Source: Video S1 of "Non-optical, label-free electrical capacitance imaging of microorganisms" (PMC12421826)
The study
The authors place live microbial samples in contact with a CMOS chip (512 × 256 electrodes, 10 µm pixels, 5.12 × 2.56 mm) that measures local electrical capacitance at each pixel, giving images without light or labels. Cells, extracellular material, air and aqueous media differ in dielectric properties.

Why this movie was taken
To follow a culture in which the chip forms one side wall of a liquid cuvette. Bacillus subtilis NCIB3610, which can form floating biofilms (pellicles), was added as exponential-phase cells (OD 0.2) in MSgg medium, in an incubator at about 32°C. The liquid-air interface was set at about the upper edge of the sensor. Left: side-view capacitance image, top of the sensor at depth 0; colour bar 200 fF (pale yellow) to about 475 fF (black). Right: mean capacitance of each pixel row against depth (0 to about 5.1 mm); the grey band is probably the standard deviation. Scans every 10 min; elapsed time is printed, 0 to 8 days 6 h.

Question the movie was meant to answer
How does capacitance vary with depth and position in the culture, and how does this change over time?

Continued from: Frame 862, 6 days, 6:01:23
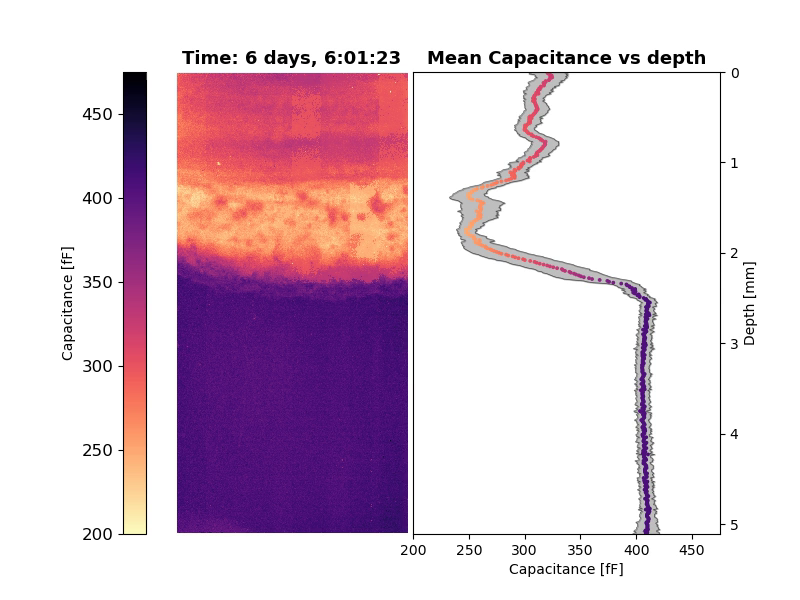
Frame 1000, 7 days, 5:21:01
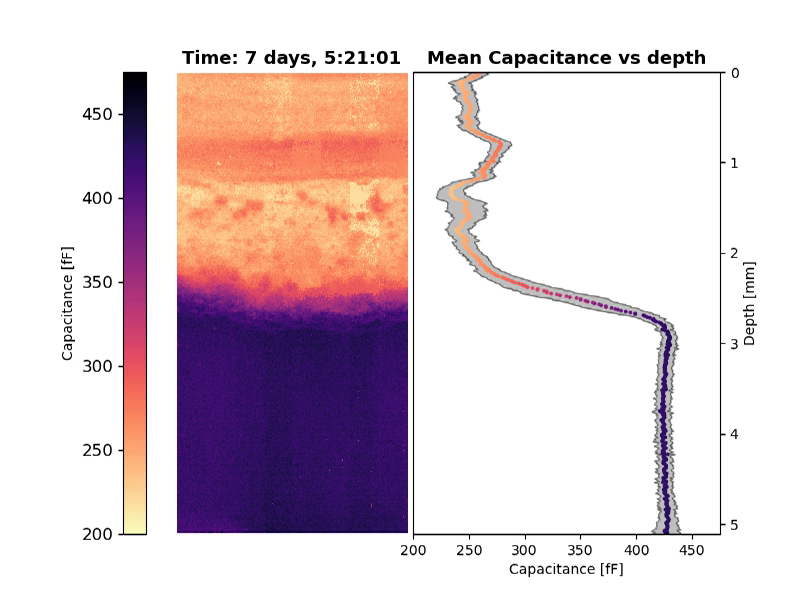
The film is advancing down the wall again while its older upper part loses the water or ions it briefly regained. The margin's midpoint moves from about 2.17 to 2.45 mm, an average near 12 µm per hour. Most of this comes in one burst: it gains only a few hundredths of a millimetre between about 9:00 and 16:00, about 0.18 mm between 16:00 and 23:20, at about 25 µm per hour, then nearly stops. The faint fringe at 2.3–2.5 mm has mostly filled in during the burst, as expected if it was loosely attached biofilm, and the pockets above keep their places.

Such stop-and-go movement in a week-old culture, probably short of nutrients, is hard to explain by growth alone. Evaporation probably lowers the pellicle, whose edge may pin to the wall and then slip, leaving matrix and cells behind; I may have given this too little weight earlier. The liquid's rise from about 408 to 427 fF fits concentrating ions, though drift could contribute. The liquid beneath the film also dips for a scan or two several times, most strongly at 10:21, and recovers too fast for cells to be responsible.

The top 0.5 mm holds near 310 fF until about 8:20, falls to about 275 fF by 14:20, then slows toward 248 fF, as drying nearing equilibrium would. It now nearly matches the lower film at about 240–250 fF.

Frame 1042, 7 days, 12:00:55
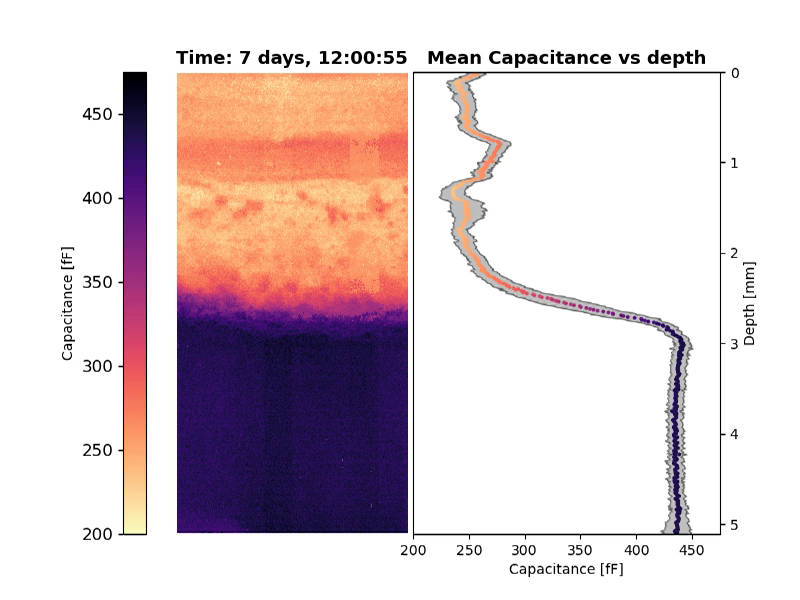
The film's lower margin keeps creeping down the wall while its upper part has stopped losing water or ions. The margin's midpoint moves from about 2.47 to 2.53 mm, roughly 10 µm per hour, and the transition now ends near 2.95 mm. It moves as a lobed front, and the pockets near 1.5 mm stay in place. This fits a slowly lowering pellicle leaving matrix and cells on the wall, with any local growth secondary.

The top 0.5 mm holds near 245–250 fF, supporting drying close to equilibrium, although earlier reversals show this state can be undone.

The liquid rises from about 425 to 437 fF at all depths while the film hardly changes, so a shared readout offset or simple gain change is unlikely. Ions concentrating by evaporation, or released by lysing cells, could cause this, as could drift confined to wetted electrodes. Liquid just beneath the film reads about 5 fF higher than deeper liquid, perhaps a mild chemical gradient, but this small difference was already present.

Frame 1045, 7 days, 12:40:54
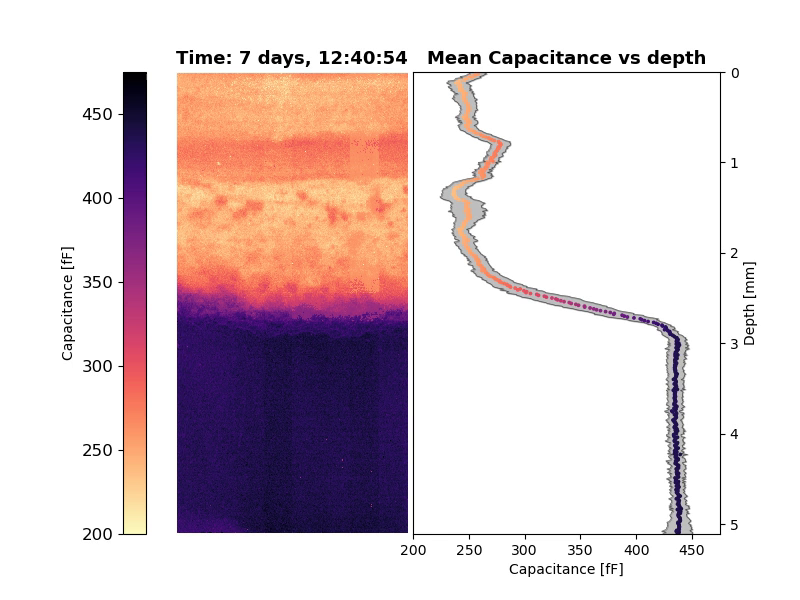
The culture shows no lasting change over these 40 minutes: the film's margin stays centred near 2.53 mm, its pockets keep their places, and its upper part holds near 245–250 fF. At the expected average creep of about 10 µm per hour, the margin would move less than one electrode.

Between these times, the liquid just beneath the film briefly fell from about 440 to 415 fF, grading back to about 437 fF near the bottom, then recovered within 20 minutes. Cells could not grow or clear from the wall that quickly. Similar dips, deepest just under the film and lasting a scan or two, have recurred every day since day 1, so this one marks no new stage of the culture. A chemically altered layer that remixed, or a thermal disturbance, could do this, but a straight-edged strip within the film shifted in the same scan, so readout is at least involved. Unlike on day 6, the upper film did not rise, so the two changes need not share one cause.

The 5 fF excess beneath the film has not yet returned after the dip, so this scan alone cannot say whether the suggested chemical gradient persists.

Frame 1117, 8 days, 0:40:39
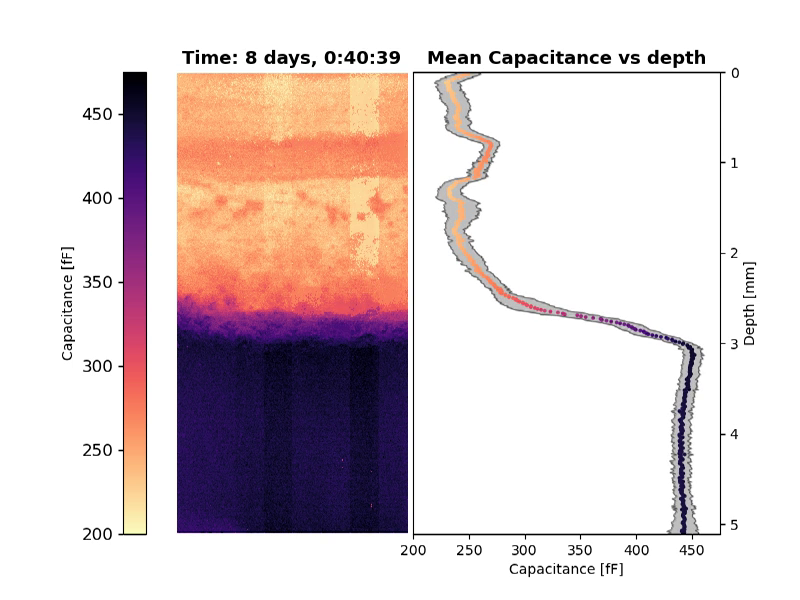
The film's lower margin has advanced again after a pause and is packing in behind a thin leading fringe. Its midpoint stays near 2.53–2.55 mm until about 18:00, then moves to about 2.66 mm in under seven hours; the average over the interval is near 10 µm per hour, so a lowering pellicle whose edge pins and slips still fits best. At about 2.5 mm, capacitance falls from roughly 325 to 290 fF, which steepens the main front. Ahead of it, a lobed fringe of about 380–430 fF reaches 3.05 mm. Loosely attached cells and matrix probably arrive first and lose trapped liquid later.

The liquid just beneath the film now reads about 450 fF, versus 441 fF deeper. This excess was back by 13:00, vanished in a brief dip to about 405 fF at 15:00, then returned and grew through the evening, which supports a chemical gradient there. Salt concentrated by evaporation, perhaps held by matrix, or ions released by metabolising or lysing cells could produce it.

The upper film loses a further 6–8 fF, slowly and also away from the straight-edged readout strips. This is small but several times the scan-to-scan variation of about 1.3 fF, so residual drying is likely, though slow drift could contribute.

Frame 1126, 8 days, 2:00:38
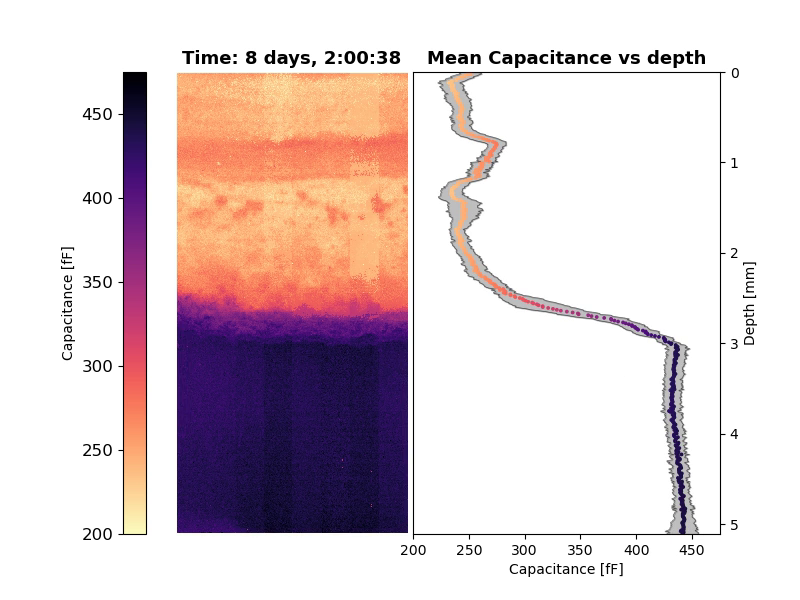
The film stays in place, while the liquid just beneath it passes through another brief disturbance. Between 1:00 and 1:20 that liquid falls from about 450 to 400 fF, grading to about 433 fF near the bottom. It returns to about 427 fF by 1:40 and 435 fF by 2:00, so the fall is abrupt and the recovery slows as it nears completion. Cells cannot grow or clear this fast.

The change is deepest near the film and toward one side, and the film shifts only a few fF, which argues against a uniform readout offset. Dilute water, such as condensate, entering at the top and then mixing is one guess, since small ions diffuse 1–2 mm in roughly this time. A thermal or electrode disturbance remains possible, and some straight-edged strips did switch.

The margin stays near 2.65–2.7 mm with its lobes. The excess beneath the film has again been lost, as in the dip at 15:00 the day before, so any ion gradient there is easily disrupted.

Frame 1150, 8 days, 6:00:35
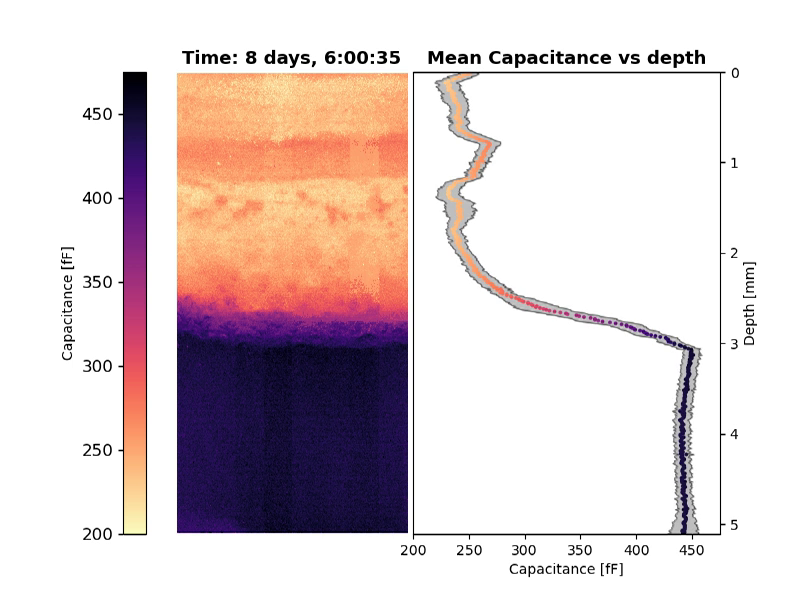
The film's lower margin has paused while the liquid just beneath it regains its high capacitance. That liquid rises from about 435 to 450 fF, most of it by about 3:20 and the rest more slowly, while deeper liquid near 5 mm stays around 443 fF. The excess is again greatest against the fringe and fades by about 3.7 mm. Its return supports a renewable source near the film, such as evaporation concentrating ions, or cells releasing them. Free salty liquid would tend to sink, so matrix or the wall surface may be holding them; local electrode behaviour is still possible.

The margin's midpoint lies near 2.66 mm, where it was just before the last disturbance, and the fringe ends near 3.05 mm. A few hours without movement fit the earlier pauses between bursts and do not mean the descent has ended. The pockets near 1.5 mm stay put. The upper film's few-fF fall is too small over four hours to read as drying.

After eight days, the culture has a lasting layer of probable biofilm on the wall, best explained by a pellicle lowering in steps, above liquid that shows no clear lasting colonisation.

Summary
*Bacillus subtilis* probably uses up oxygen in still medium, gathers near the air and binds itself with matrix, though the chip reports only dielectric change at the wall. At the start the wall was wetted nearly throughout (about 380–415 fF), and its pattern was mainly surface-related. From 6–10 h the top 0.5 mm rose above the liquid below, peaking near 410 fF at 17–23 h. During day 1, between about 6:38 and 18:38, it reversed to low capacitance, as matrix, packed cells or drying would cause. By 2 days 21:17 a film zone reached 1.2 mm and isolated specks, probably small clusters, had slowly collected below it. Its margin reorganised quickly from about 3 days 3:37, just after a brief disturbance of the whole culture, then averaged about 10–13 µm per hour, to about 2.7 mm by 8 days 6:00, clearly in bursts and pauses from day 4. A pellicle lowering in steps and leaving biofilm on the wall fits best. The upper film briefly regained capacitance on days 3, 4 and 6, often while the liquid lost some, probably by taking up water or ions in a shared disturbance. The liquid rose to about 440–450 fF, as evaporation concentrating ions could cause.

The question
The movie answers this clearly for capacitance, but only partly for biology. At 0:00:00 depth differences are small. At 2 days 21:17 the top reads about 303 fF and deep liquid about 405 fF. By 7 days 5:21 the film reads about 240–280 fF above a transition centred near 2.45 mm, and by 8 days 6:00 near 2.7 mm, with liquid near 445 fF. Across the wall, the margin is lobed and lags at one side, best seen from 4 days 19:21 onward. Dips just beneath the film, lasting a scan or two, recur from day 1 to day 8 and are not growth. Biomass, water loss, ions, trapped gas and a falling waterline cannot be separated without a sterile control or optical view, and straight-edged strips involve readout.

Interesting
1. The near-air layer first rose, then fell below the liquid. Active cells may change ions or surface charge before matrix displaces water. In another cuvette study this strain gathered in a band about 1 mm thick beneath its pellicle, which also climbed the walls (PMC6499031). Confidence is moderate for the sequence, low for the cause. Compare wild type, *eps tasA* mutants and sterile MSgg, with oxygen and pH microsensors and matrix reporters.

2. On day 6 the upper film gained capacitance from the top down, at roughly 0.4 mm per hour, then lost it. The liquid and the film at 1.3–1.9 mm fell together instead, and the lower film then recovered with its pockets in place. Cooling with condensation could link these, and film regions may differ in wettability, perhaps through BslA or packing. Confidence is moderate for reversibility, low for mechanism. Log temperature, and step the humidity over wild-type and *bslA* films while imaging a water-soluble dye.

3. In the ageing culture the margin advanced in bursts of about 0.1–0.2 mm separated by pauses of several hours, and left a persistent internal boundary near 1.2 mm, its day-2 edge. The pellicle's edge may pin to the wall and slip, so the wall film may record its successive positions. Confidence is good for the stepping, moderate for the cause. Block evaporation, film the waterline from the side, and section the film to map motile, matrix-producing and sporulating cells.

